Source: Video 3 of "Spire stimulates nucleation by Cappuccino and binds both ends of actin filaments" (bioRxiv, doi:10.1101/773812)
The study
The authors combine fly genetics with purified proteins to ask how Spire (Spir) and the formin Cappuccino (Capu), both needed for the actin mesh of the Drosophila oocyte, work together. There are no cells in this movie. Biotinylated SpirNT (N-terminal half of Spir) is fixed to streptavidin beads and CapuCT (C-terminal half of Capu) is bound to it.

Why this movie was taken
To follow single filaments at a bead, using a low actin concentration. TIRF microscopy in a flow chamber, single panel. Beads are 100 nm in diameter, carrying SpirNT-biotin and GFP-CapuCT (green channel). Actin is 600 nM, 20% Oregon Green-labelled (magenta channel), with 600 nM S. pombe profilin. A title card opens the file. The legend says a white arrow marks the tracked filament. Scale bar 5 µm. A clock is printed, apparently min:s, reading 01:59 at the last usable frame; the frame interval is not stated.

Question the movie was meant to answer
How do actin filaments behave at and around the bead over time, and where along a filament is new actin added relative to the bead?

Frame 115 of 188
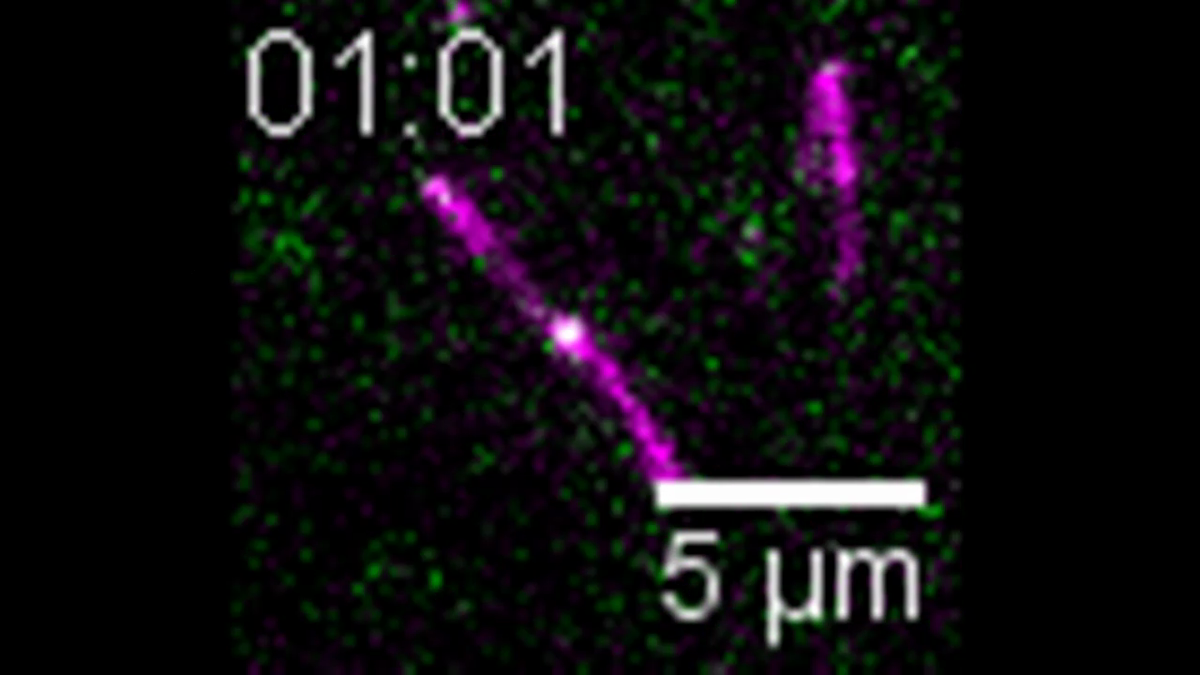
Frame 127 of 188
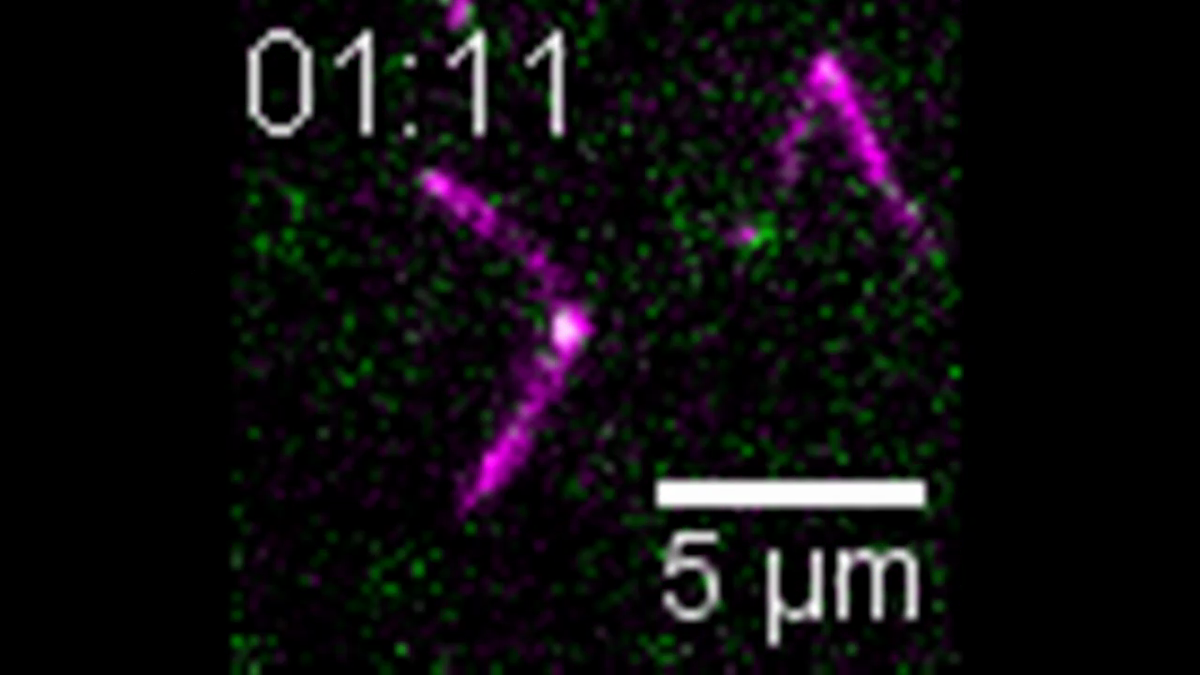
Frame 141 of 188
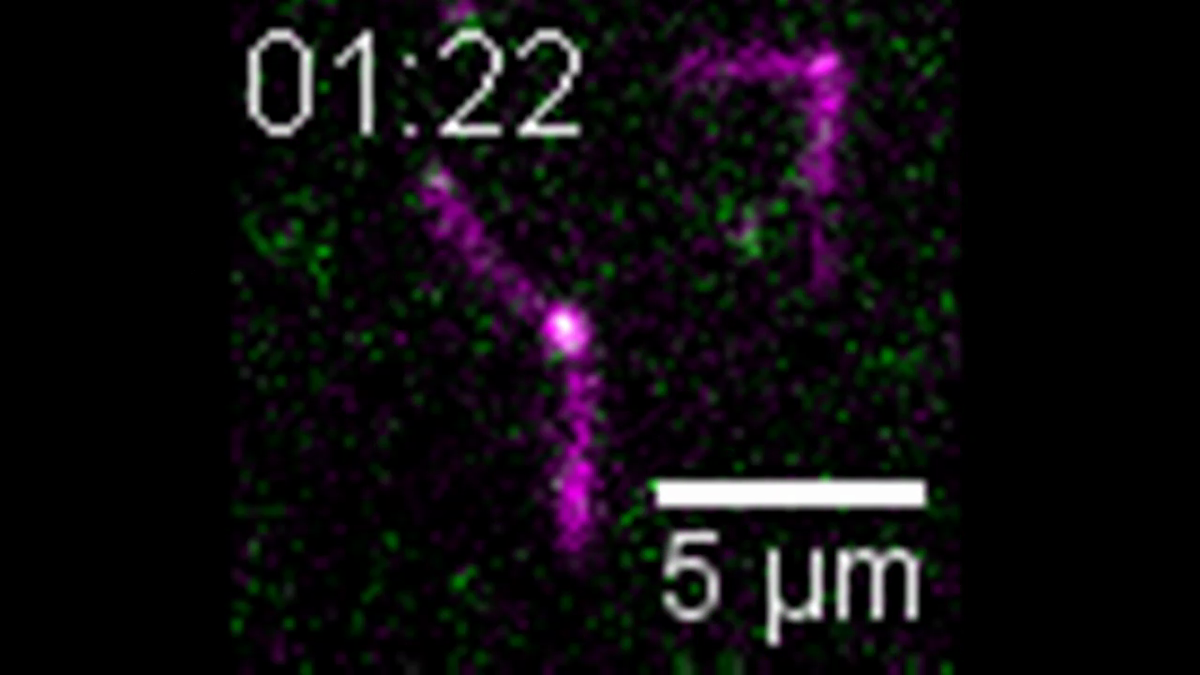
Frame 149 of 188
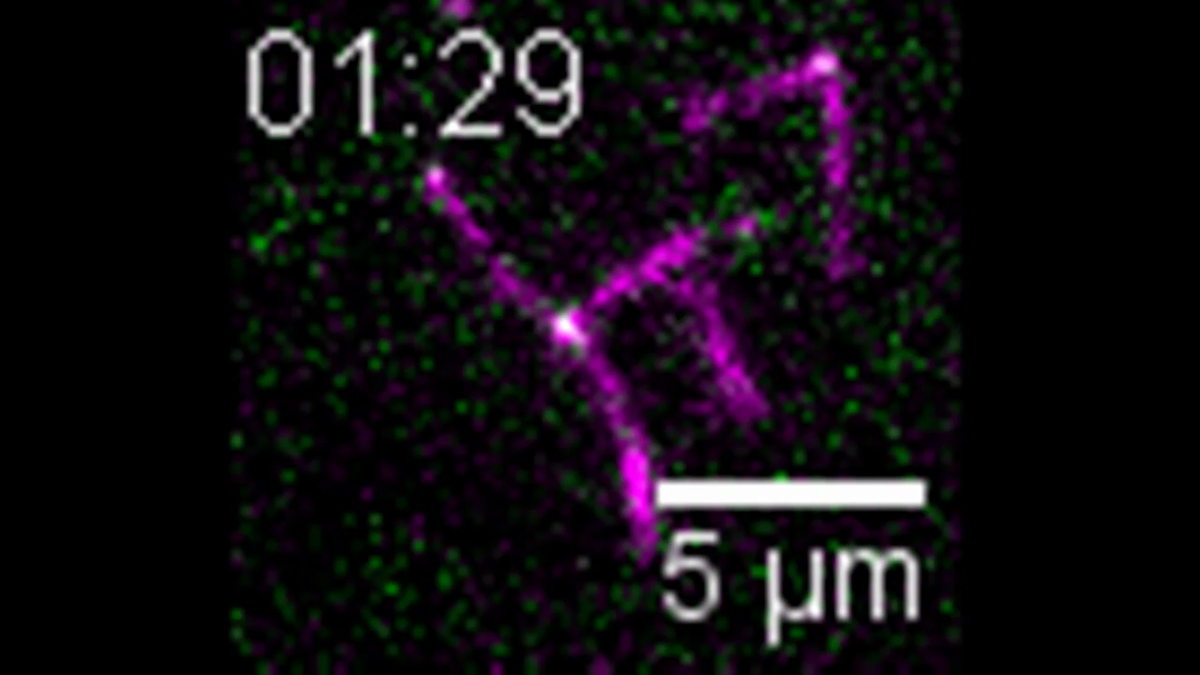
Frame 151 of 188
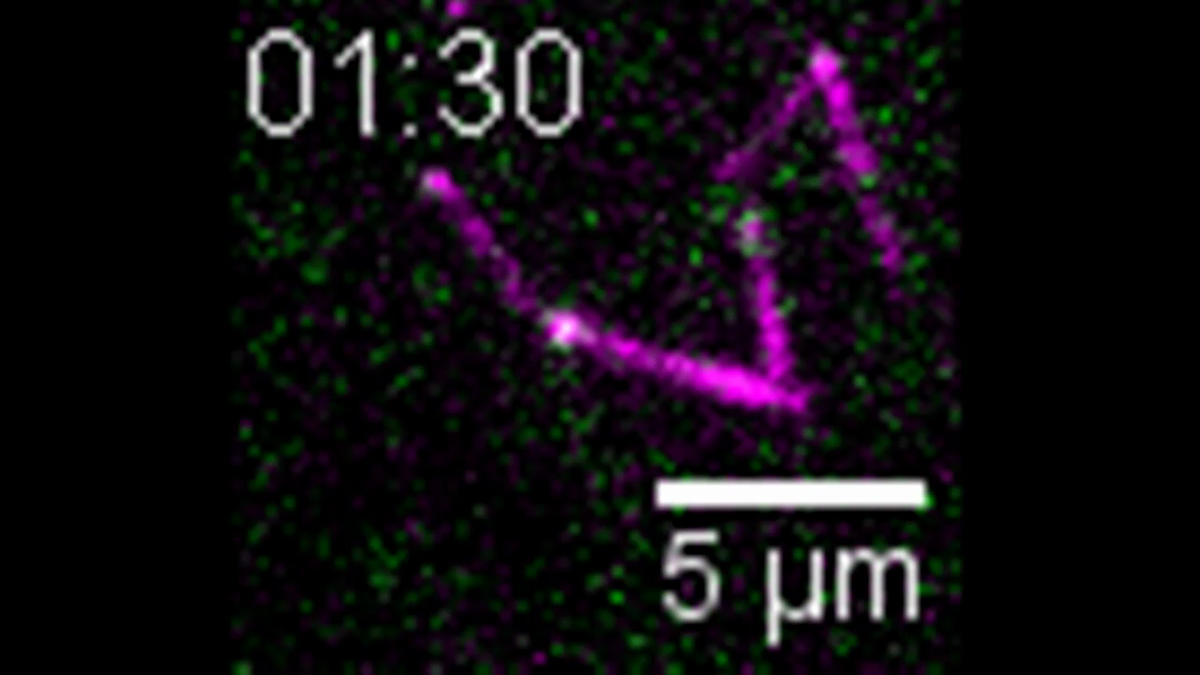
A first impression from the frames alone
Growth stops when the far tip docks on a pre-existing spot, and no buckle forms. Seen: the spot is present from 00:01. A filament tip reaches it at about 01:01 and stays to 01:59. The filament remains near 3.6-3.8 µm with only small reversible bows, while its partner on the same bead gains about 2 µm. Inference: subunits had been entering at the far tip, and docking blocked them. Entry at the bead-held end should have produced a large bow, because a filament this long buckles at a very small force. Spire's N-terminal half blocks barbed-end growth in other work (PMC3934834), so the spot may be a second SpirNT/CapuCT bead that caps a barbed end. If so, one filament is held at its pointed end by one bead and its barbed end by another, a possible way to link nucleation sites into a mesh. Nonspecific sticking is equally possible.

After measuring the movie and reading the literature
Filament stops growing when a second spot catches it
In one event, an actin filament held at one end by a Spire/Cappuccino bead stopped lengthening once its free end landed on a second surface spot carrying Cappuccino, and stayed nearly straight; the source paper already reports this behaviour from other movies as barbed-end capture and capping by Spire beads.

One filament on the central Spire/Cappuccino bead grows upward and, at 01:01, its free tip lands on a small surface spot and stays to the end of the clip. This is a single event. The clip has no release, no polarity label, no label for Spire and no control beads, so the cause cannot be tested here; it rests on the source paper.

The arrest is real. The arm lengthened at 38 nm/s (35-41, n=27 frames) before docking, without slowing (42 nm/s in the last 28 s), and at 0.6 nm/s (-1.6 to 2.4, n=30) afterwards. In the first 20 s after docking a small rise, 8.6 nm/s (-0.7 to 21), is not excluded. The one partner on the same bead kept growing at 37±5 nm/s from 66 to 87 s, so neither actin supply nor the bead had failed. Later it is obscured, so the first reader's 2 µm gain is only partly measurable.

No large bow forms. Between bead and spot the filament is on average 0.05 µm longer than a straight line, never more than 0.14 µm, with no trend. Insertion at the bead-held end at the earlier rate would have added about 2.2 µm. The same tracer readily reports a visibly bent path, and bead and spot drift together.

The spot is not bare glass: before docking its green signal is 8.7 SD above background, while filament of similar magenta shows almost none, so it carries GFP-Cappuccino. A second small bead is the natural reading, but bead identity and Spire on it are inferred.

The explanation is in the source paper. Neighbouring Spire beads capture barbed ends, and captured filaments do not measurably grow. Fig. 4A shows growth falling from 7.0 to 1.0 subunits/s during capture and recovering after release; Fig. 4B and Video 9 show filaments held at both ends by different beads. Fig. 5 shows Spire capping barbed ends through its first WH2 domain, and Fig. 7 draws such capture linking vesicles. The Discussion says Cappuccino-bound barbed ends stop growing on meeting these beads. KIND/Cappuccino beads do not hold filament ends, which makes nonspecific sticking less likely than 'equally possible', without excluding it here.

A near approach to a greener spot 8 s earlier did not lead to capture, but contact is not resolved. What remains is that a movie used to show where growth occurs also contains one unannotated capture; Fig. 2B follows the other arm. The observation is confirmed, the interpretation sound, and the result ordinary given the paper's Fig. 4.

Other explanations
Nonspecific sticking that blocks the tip sterically, about 10%: glass is PEG-passivated and blocked with pluronic and casein, and the paper says KIND/CapuCT beads do not bind filament ends; nothing in this movie itself excludes it.
CapuCT on the spot, rather than Spir, stalls the end, about 3%: the KIND/CapuCT result argues against.
Growth continues but slack is hidden out of plane, about 1%: over 2 µm would be needed while contour, chord and tip position stay steady.
Growth had already stopped before docking, under 1%: 42 nm/s (26-52, n=10) in the preceding 28 s.
Drift, duplicated frames or display artefact, under 1%: duplicates removed, separation stable.

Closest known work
Source preprint 10.1101/773812 (opened; no PMC id found by search): same proteins and bead type, same arrest on capture, including filaments held at both ends. Differs only in being other movies, with two-colour polarity (Fig. 4A, SpirNT only) or with capping protein and more profilin (Fig. 4B).
Nearest PMC paper opened: PMC3934834 (passages): soluble Nt-Spire caps barbed ends and alternates with Fmn2; same capping, but no retained pointed end or bead bridge in the passages read.
PMC2034408 (search abstract only, not opened): Capu and Spire organise the oocyte mesh; context only.
Left as new: only that Video 3 contains one further, unannotated example.

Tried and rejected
My earlier reading that the tip touched a second, greener spot for 3 s is withdrawn: contact is not resolved. Those same frames inflated the pre-docking rate (43, and 52 nm/s late), now 38 and 42. My remark that tips touch elsewhere without stopping was not measured and is dropped. A spot tracker with a wide window jumped to mid-filament in frames 119-123, giving a false 5.6-5.9 nm/s trend in contour and chord; corrected in a check. Automatic traces that ran along the scale bar or another branch were dropped by eye. The bleaching pattern along the docked arm is too noisy to rely on. The bead A-to-B path in Video 9 (20-21 µm mostly, up to 23.6 where filaments cross) is only a rough check. Searches for bridging, buckling or a published version found nothing closer.

